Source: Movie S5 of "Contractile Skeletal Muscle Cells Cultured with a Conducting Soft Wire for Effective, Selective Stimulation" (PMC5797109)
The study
The authors culture mouse C2C12 muscle cells in a collagen/Matrigel sheath around a soft conducting-polymer wire (PEDOT/polyurethane). The wire serves as an internal stimulating electrode, and the authors test its use in co-culture with other cells.

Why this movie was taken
It is the co-culture test with human THP-1 monocytes. Two muscle bundles were set 3 mm apart in a Matrigel-coated dish, and monocytes were seeded between them and left 1 h to adhere. Bipolar current pulses (1 mA, 1 ms, 1 Hz) were applied between the wire in the left bundle and an external carbon electrode; the right bundle was the resting one. A companion movie shows monocytes without muscle under the same pulses. This is a single greyscale transmitted-light view with no fluorescent marker. Left in the frame is the stimulated side, right the resting side; the paper does not say whether either bundle lies within this field. Images were taken every 10 min, for about 15 h according to the text. No clock or scale bar is visible in the first and last frames.

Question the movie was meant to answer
How do monocytes behave over hours when placed between a stimulated and a resting muscle bundle, and do they change position?

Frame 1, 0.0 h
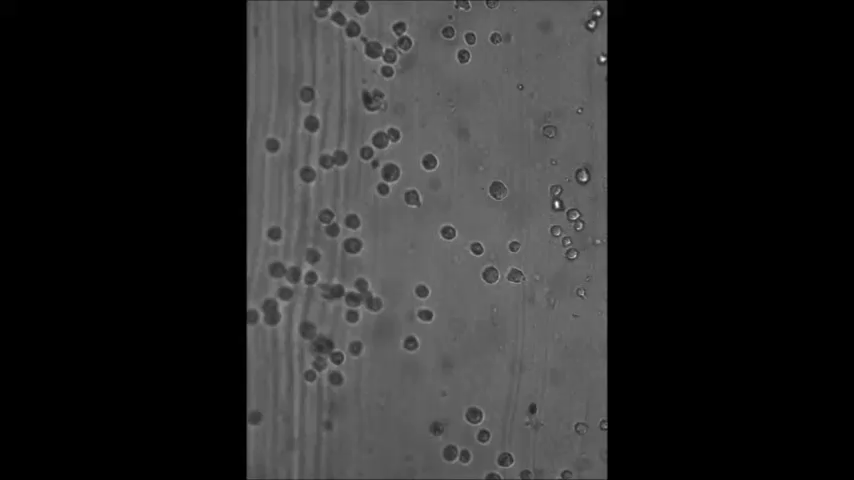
Human THP-1 monocytes sit on Matrigel in the gap between two mouse muscle bundles, one paced through its internal wire and one resting. In other work, contracting muscle releases cytokines and chemokines such as IL-6 and CCL2, and monocytes sense such gradients through surface receptors, polarise actin toward the source and crawl. A small protein would need many hours to diffuse across 3 mm, so any guidance should build slowly. The experiment asks whether the stimulated side draws or activates the monocytes. Direct effects of the current are an alternative, which the companion movie without muscle helps to test, although balanced bipolar pulses should give little net directional cue.

At the start the monocytes look mostly unpolarised: nearly all are round, single or in small contact groups, as expected for a leukaemia line that normally grows in suspension and adheres weakly. A few have a pointed edge or ragged projection, perhaps early protrusions or damaged cells. The cells are already denser toward the stimulated side, so later crowding there would not by itself show attraction. Small, bright-rimmed bodies toward the resting side may include dying cells or fragments, but focus differs across the field. The parallel streaks near the stimulated side cannot be identified as muscle; they may be substrate texture.

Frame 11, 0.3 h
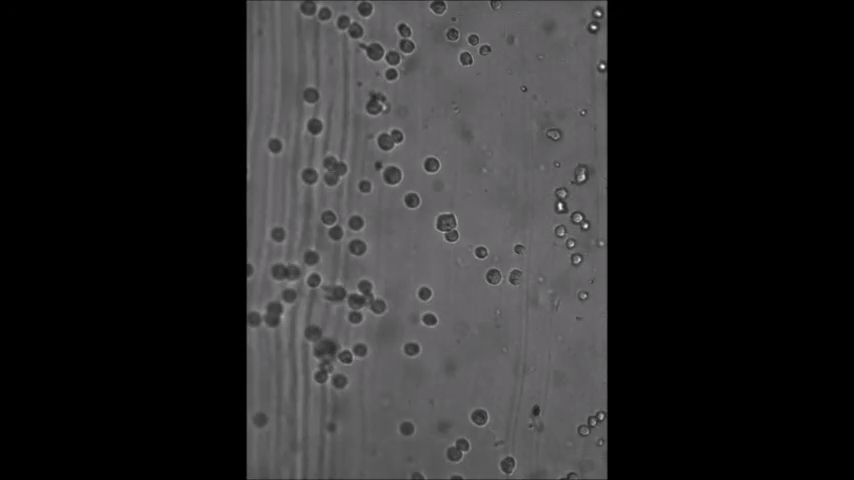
Most monocytes hold their place as though anchored to the Matrigel, while a loosely attached minority relocates; the small shift shared by the whole field is stage drift. Near the stimulated side, a pair becomes a trio and two small cells leave the neighbourhood of one large monocyte. Farther toward the resting side, a large cell vanishes from its spot and a similar, now angular one sits against a smaller neighbour about three cell diameters closer to the stimulated bundle. They are probably the same cell, but its path was not captured.

These few moves lean toward the stimulated side, yet the movers show no sustained front and rear. Amoeboid crawling could cover such distances, but so could rolling or medium flow, and a muscle-derived gradient has had little time to form. Two cells with pointed or ragged edges are now rounder, so those projections, if protrusions, were transient rather than the start of stable polarity.

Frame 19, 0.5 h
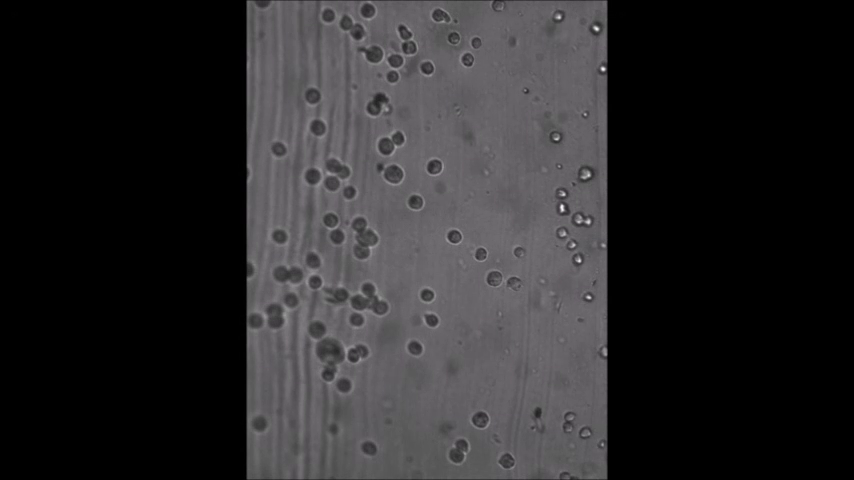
A mobile minority of monocytes now travels consistently toward the stimulated side, while most cells remain anchored. The large angular monocyte leaves its small neighbour, becomes egg-shaped as it crosses about four of its own diameters, and ends wedged between two other cells. Its narrow end points roughly along its path, which fits amoeboid crawling, probably driven by actomyosin, and suggests it stops on meeting other cells. At least four others shift the same way by one to several diameters, including a bright-rimmed cell near the resting side, so not every such body is fixed debris.

Shared direction this early could still reflect medium flow or rolling of loosely attached cells; a new gradient across 3 mm remains an unlikely sole cause. One monocyte becomes pointed in place, showing that its cortex is active. Near the stimulated side, a small cell slides slightly toward the resting side and presses against a neighbour, so the two-lobed body there is a pair rather than one deforming cell. Beside it, an irregular mass has rounded into a very large, smooth body, perhaps a swelling, injured cell or a blurred cluster.

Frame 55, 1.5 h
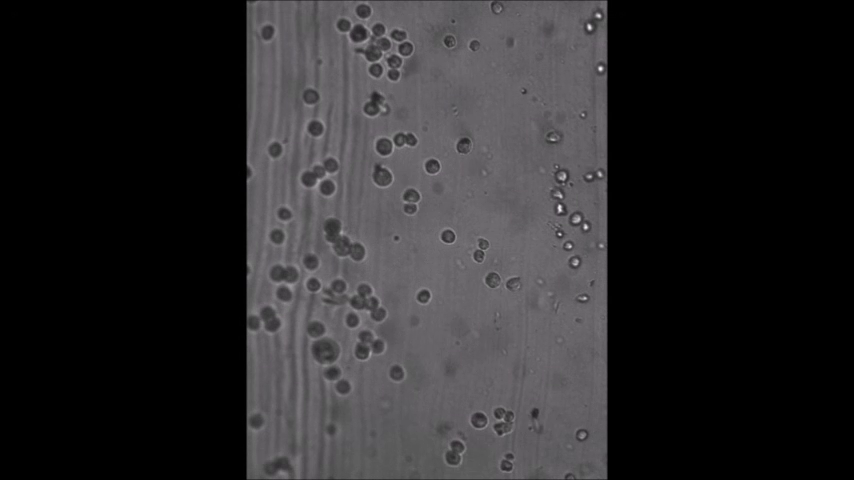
The mobile monocytes keep streaming toward the stimulated side, and many now stop on meeting other cells, so aggregates grow. Several single cells from the upper middle of the gap join the upper group, while a chain forms lower down as two cells meet a neighbouring cluster. Probably adhesion molecules such as integrins hold these contacts, although simple trapping would look similar.

Small cells from the resting side cross many cell diameters; one ends against a previously isolated monocyte. Three others gather around a fixed dark body, then a small group lies beyond it, again nearer the stimulated side. Pointed or flattened outlines in a few cells favour active crawling, but most movers look round, so flow or sliding down a sloping gel remains possible.

Some bright-rimmed cells darken as they cross the field, so the rim largely reflects focus, not death. The very large body stays stable, which weakens the idea of progressive swelling.

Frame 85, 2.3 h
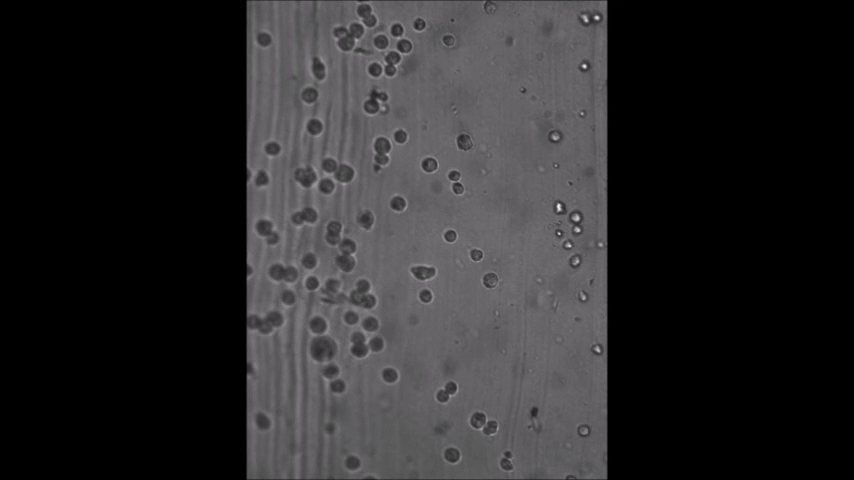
Monocyte contacts now prove temporary: the mobile cells touch, squeeze past or leave their neighbours, then resume moving toward the stimulated side. This corrects the idea that meeting another cell ends a journey; adhesion or trapping only delays it. The angular monocyte right of mid-gap stretches around its round neighbour, detaches, and covers about four diameters within one imaging interval, ending elongated and tapered. Such squeezing, with pauses and sprints, favours actomyosin-driven amoeboid crawling over passive rolling.

Elsewhere, a large monocyte pulls away from a small dark body that stays fixed, and joins a group nearer the stimulated bundle. The lower cluster breaks up, and an elongated cell appears beyond the upper group. A pair from the resting side crosses many diameters still together, which shared guidance, adhesion or drift could explain, while round cells close to its path barely move. The common direction is therefore robust, but whether muscle signals, the pulses or the substrate set it remains open.

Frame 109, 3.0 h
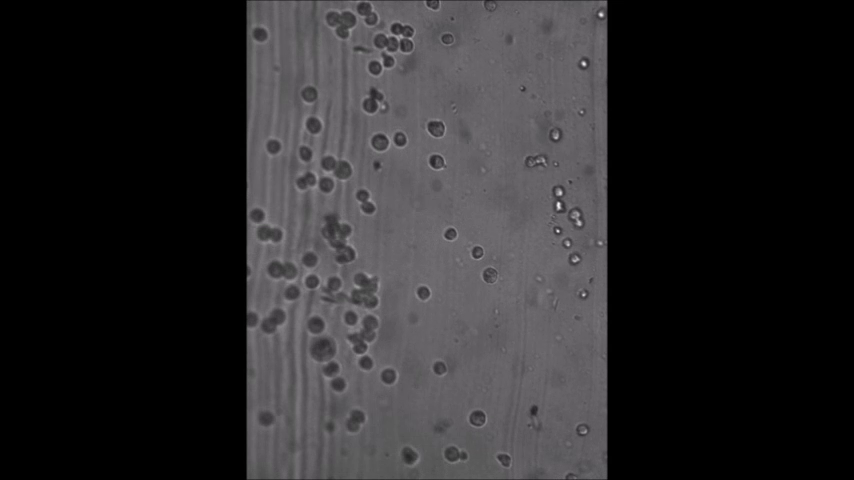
Mobile monocytes keep moving toward the stimulated bundle in pauses and sprints, and some now leave the field on that side, so clusters there are passing stations as well as endpoints. Two bright-rimmed cells from near the resting side each cross roughly ten cell diameters, and one makes more than half that journey in a single interval. If THP-1 cells are about 15 µm wide, that is over 9 µm/min, about twice the mean of 5 µm/min reported for THP-1 cells crawling on Matrigel toward CCL2 (PMC2855346). Such a sprint is plausible for a crawling cell but leaves room for passive help.

The angular monocyte probably joins the central cluster near the stimulated side, where an elongated cell appears as it vanishes, then rounds up. Lower down, a cell leaves its large partner, touches another anchored monocyte, passes it and continues. Two pairs travel without separating, perhaps adherent. A small dark body, possibly a fragment, also detaches from a cell and moves the same way, which favours drift or flow contributing. Nearby anchored monocytes barely move, so adhesion strength may determine which cells travel.

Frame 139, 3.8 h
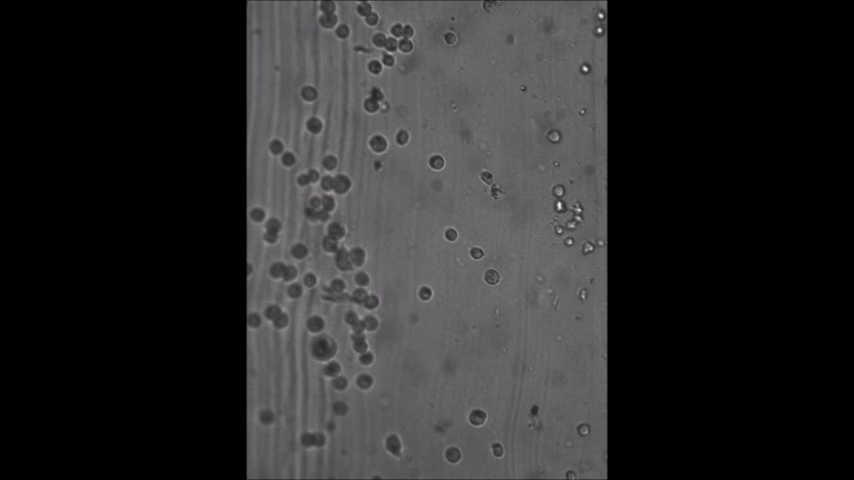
Monocytes still travel toward the stimulated bundle, but movement between clusters now gives better evidence that they propel themselves. The large angular cell right of mid-gap rests, then sprints about four diameters per interval, passes two round cells and disappears near the stimulated-side edge, probably leaving the field. The ragged pair from the resting side also advances several diameters, still together and with changing outlines.

In the central cluster, a pair joins from above while the aggregate loosens into a chain. One cell turns triangular, pointing toward the resting side, and another probably crosses from the lower cluster along a brief bridge. These moves run across or against the common direction, so passive flow alone explains them poorly; local adhesion and actomyosin contractility are likely contributors.

Several isolated mid-gap monocytes remain anchored. Near the resting side, some bright-rimmed cells become angular, suggesting active protrusion. This still cannot separate muscle signals from current or substrate effects.

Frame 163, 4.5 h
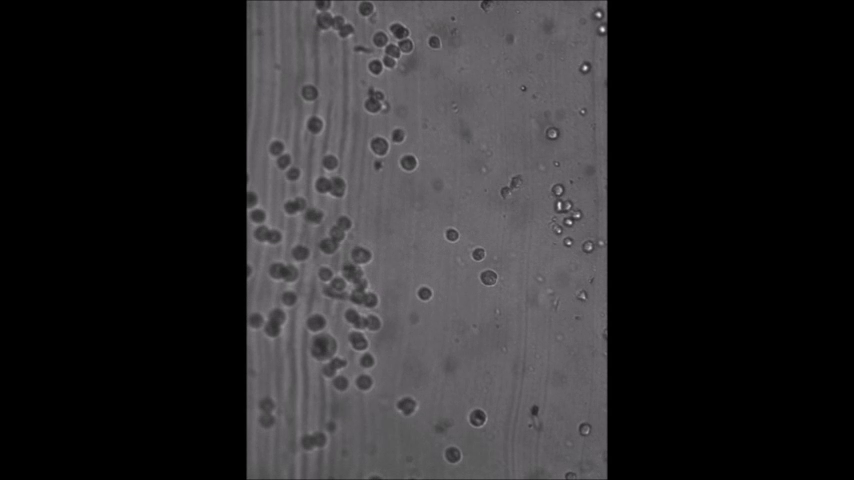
Individual monocytes now switch between anchored and mobile states, so these are not two fixed populations. Two isolated mid-gap cells that held still for most of this interval release late and move about one to two diameters toward the stimulated side. Their adhesion probably weakens as cortical contractility or protrusion begins.

The ragged pair does the opposite: it stops, swings about its contact, then retreats more than one diameter toward the resting side, still together. That reversal, against nearby cells' travel, argues further against flow alone and shows that the directional bias is not obligatory.

Near the stimulated bundle, the compact central aggregate unravels into a chain and then small groups, while a large neighbour stretches and rounds up again. Lower down, a lone cell crosses about five diameters and stays beside an anchored one.

Several angular cells near the resting side have rounded up, so their protrusions, if that is what they were, were transient. The cause of the bias remains unresolved.

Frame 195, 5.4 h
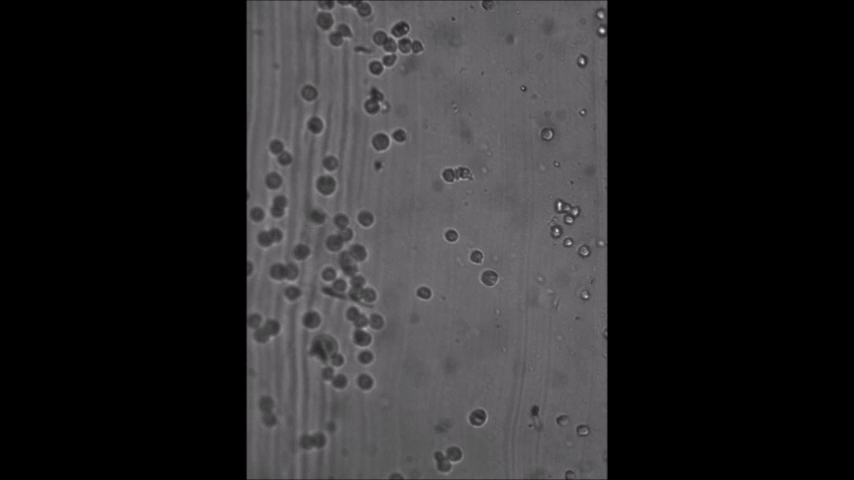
Monocytes still favour the stimulated side, but one group now makes a sustained journey the other way, the best evidence so far that these cells move under their own power. A two-lobed monocyte, or adherent pair, low in the gap stretches, changes outline and travels about four diameters away from the stimulated side and along the gap until it touches an anchored monocyte. Uniform flow would not carry it that way; probably actomyosin contractility and a local cue or random persistence do.

Meanwhile, a bright-rimmed monocyte leaves the resting-side cluster, crosses about twelve diameters in three intervals and stops beside the central cluster. The ragged pair's retreat proves temporary: it sprints several diameters toward the stimulated bundle, then pauses, still together. Another mid-gap cell releases abruptly and probably slips through a small stack, leaving on its far side.

The upper group absorbs a lone cell and rearranges, while four mid-gap cells barely move. Adhesion state thus still governs when cells travel; what sets the bias remains open.

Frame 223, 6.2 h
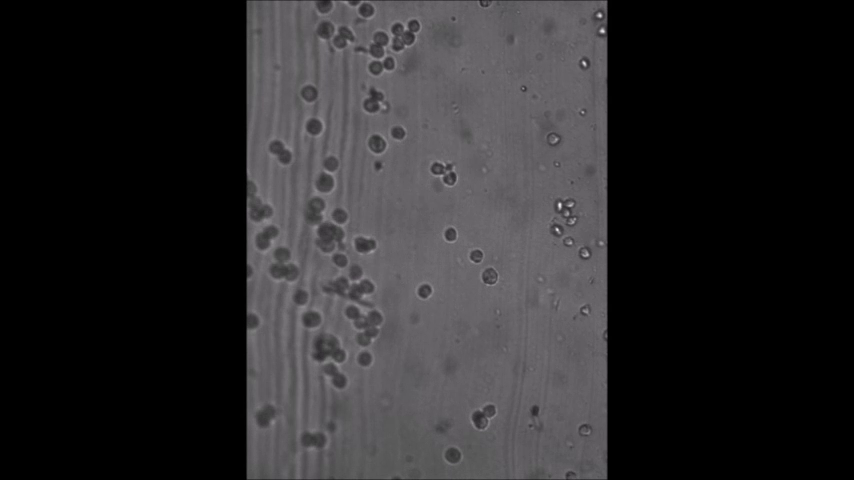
Monocytes still favour the stimulated side, but they increasingly arrive in ones and settle against other cells. Low in the gap, a small resting-side cell holds still, then sprints about five diameters in two intervals and stops against the large anchored monocyte. Just below, the two-lobed traveller leaves the other anchored monocyte, the one it had reached earlier, and continues along the gap out of the field, extending its cross-bias journey. Lower near the stimulated side, another lone cell leaves its place and probably joins the pair near the edge, where a third cell appears as it vanishes.

In the central cluster, cells pack tightly while one at its margin, or an overlapping pair, turns angular, elongates and detaches, suggesting active cortical remodelling. Some resting-side cells turn angular and shift slightly along or away from the gap, so shape change and bias are not tightly linked. Four mid-gap monocytes remain anchored.

The very large body has shown separate dark lobes since about 4.8 h and is clearly lobed now, so my "stable" label no longer fits: it is probably a cell cluster, though blebbing in a dying cell is possible.

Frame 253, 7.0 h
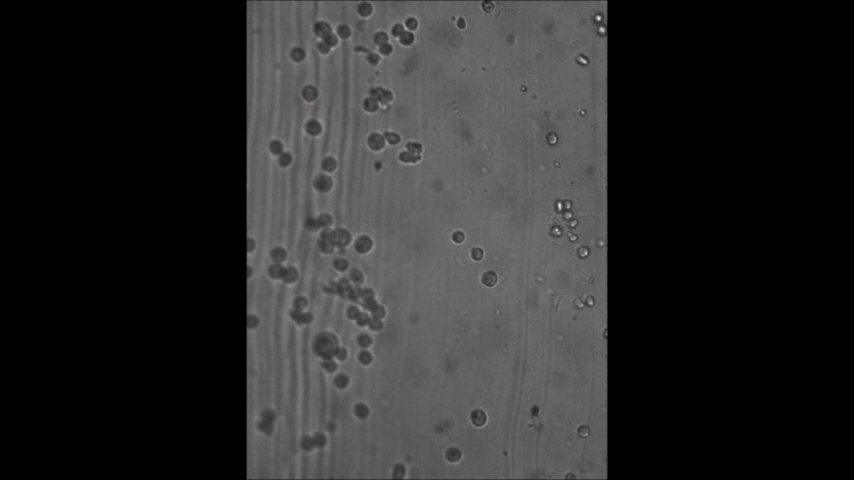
Monocytes continue toward the stimulated side, using contacts as waypoints. Low in the gap, the small cell that had stopped against the large anchored monocyte pivots around it, then leaves from its far side and travels about eight diameters in two or three intervals. One long-anchored mid-gap cell vanishes from its place as a cell appears at the edge of the central cluster, probably a release and a rapid sprint. Its neighbour instead turns angular and creeps under one diameter toward the resting side, which uniform drift would not produce. Groups at the stimulated edge largely leave the field.

Passive transport probably adds to the bias: low in the gap, a dark speck far too small for a monocyte moves toward the stimulated side by up to about one cell diameter per interval. The sprints are several times faster, so such drift alone does not explain them.

Near the stimulated side, a large round monocyte moves up against a neighbour and draws out into a two-lobed shape without resolving into two cells, so deformation is likelier than division. A resting-side triangular cell does resolve into two, perhaps after overlap. The ragged pair advances and becomes four-lobed, so it may hold more than two cells.

The very large body looks smoother again, so its lobing does not establish progressive death.

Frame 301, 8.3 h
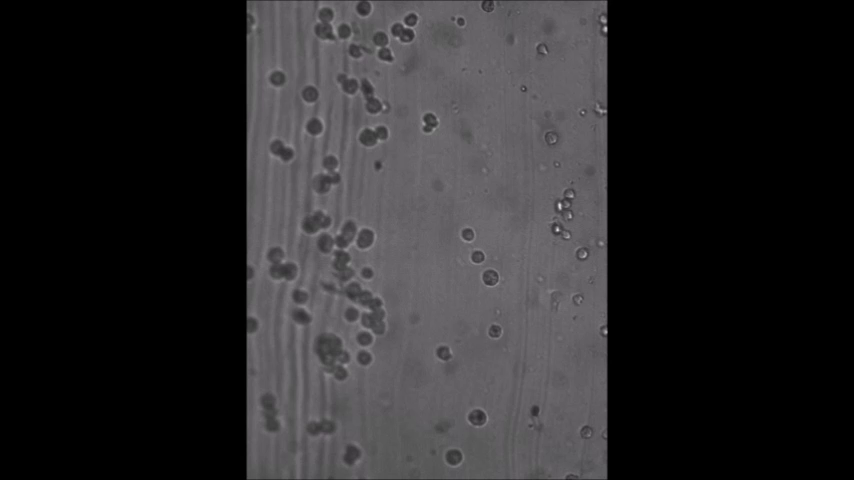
The adherent ragged pair finally separates, and its members go opposite ways, so adjacent monocytes need not share one directional decision. The group strings out beside two neighbours and pulls back. One part then heads toward the stimulated side and probably ends against a large monocyte, while the other turns elongated, then two-lobed, and moves along the gap and slightly toward the resting side. Local contact forces and each cell's own polarity explain this better than a shared gradient or flow.

The wider bias continues: two monocytes appear near the resting edge and advance several diameters per interval. Above them, a long-stationary bright-rimmed body abruptly relocates about three diameters and becomes angular, probably a live cell releasing its adhesion. Lower down, a lone cell briefly joins a pair, moves on and leaves the field.

One mid-gap monocyte creeps the opposite way beside two stationary neighbours. The upper rosette loosens, with one cell elongating. The very large body again shows several outlines, favouring a cluster over one swollen cell.

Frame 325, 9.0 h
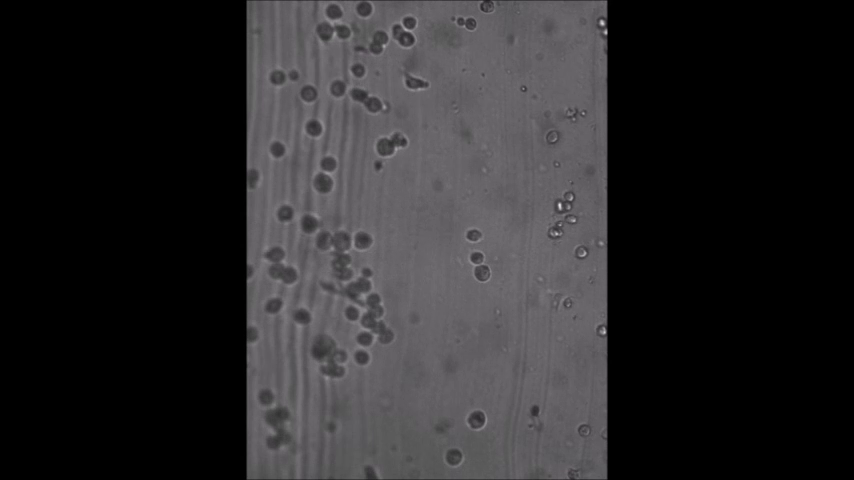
Anchored monocytes continue to release, sprint and dock, with the stimulated side still favoured. Low in the gap, the two cells that recently came in from the resting edge keep running almost in step, each crossing several more diameters in two intervals. One probably joins the central cluster's edge; the other passes below it and is lost, perhaps into the lower group. A triangular resting-side cell first hesitates, then crosses about five diameters and stops beside a small stationary body.

Other moves need self-propulsion or pulling by neighbours. The former ragged-pair member runs along the gap, now veering slightly toward the stimulated side, and stretches into a tapered shape as polarised actomyosin would produce. In the upper gap, a large monocyte shifts about one diameter toward the resting side while its partner becomes ragged and another cell docks, perhaps because contacts transmit force. An elongating cell partly exits along the gap, also slightly against the bias.

The ragged resting-side body advances two diameters while looking fragmented, so it could be protrusive or dying. Guidance remains unresolved.

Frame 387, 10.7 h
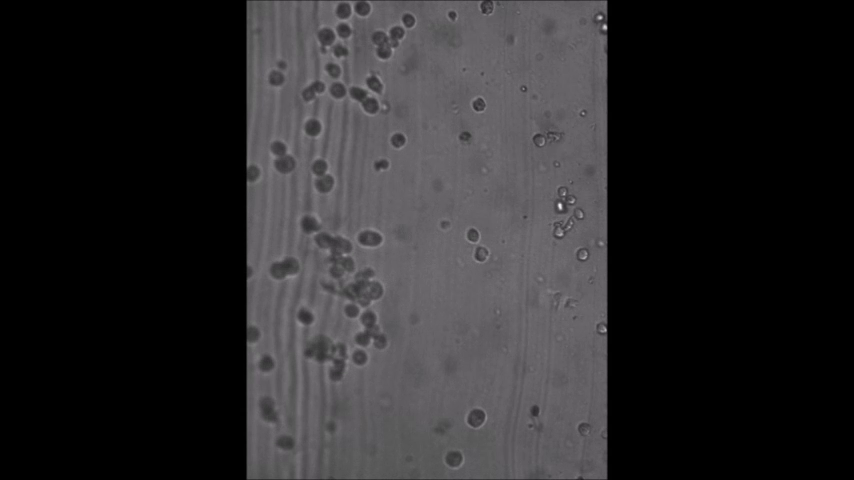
Monocytes keep sprinting and docking toward the stimulated side, but one now comes back from that edge, so the end of the field is not an irreversible destination. Near the lower stimulated edge, a cell enters and moves one to two diameters toward the resting side, perhaps the lone cell lost nearby shortly before. Reversals like this suggest that individual polarity can override the bias.

The large anchored member of an upper-gap pair releases late, probably pauses at a two-cell stack, then reaches another monocyte about five diameters away, while its smaller partner stays behind. In mid-gap, the largest of three cells vanishes within one interval as a large cell appears in the central cluster. The tapered runner turns toward the stimulated side, docks and rounds up.

Beside that cluster, one monocyte becomes oval with two dark centres; this may be division or overlap. The very large body turns granular and irregular: a loosening cluster or dying cells. The ragged resting-side body stretches, then meets a round neighbour, so it is probably motile rather than inert.

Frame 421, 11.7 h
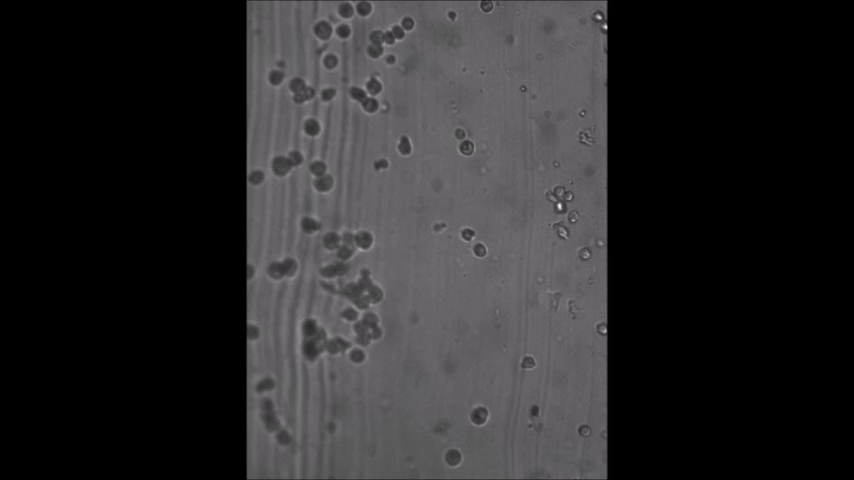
Monocytes keep relaying toward the stimulated side, swapping partners as they go. One bright-rimmed cell beside the ragged body crosses about five diameters in two intervals and docks against a small dark cell. Another sprints to a lone mid-gap cell; one of the two then continues to a pair near the stimulated edge, whose smaller member leaves its old place. Adhesion probably forms and releases cell by cell.

Passive transport gains further support: another dark speck, far too small for a monocyte, glides toward the stimulated side at about one cell diameter per interval until it meets a small body, so flow or sliding probably adds to the bias. The ragged body does the reverse, speeding up over two diameters toward the resting side, which suggests it is a live, protruding cell, although its broken outline could also mean injury.

The granular mass merges with a dark neighbour and shows distinct dark, round units, favouring a cluster. The two-centred oval I thought might be dividing becomes one round cell within an interval, so overlap is likelier.

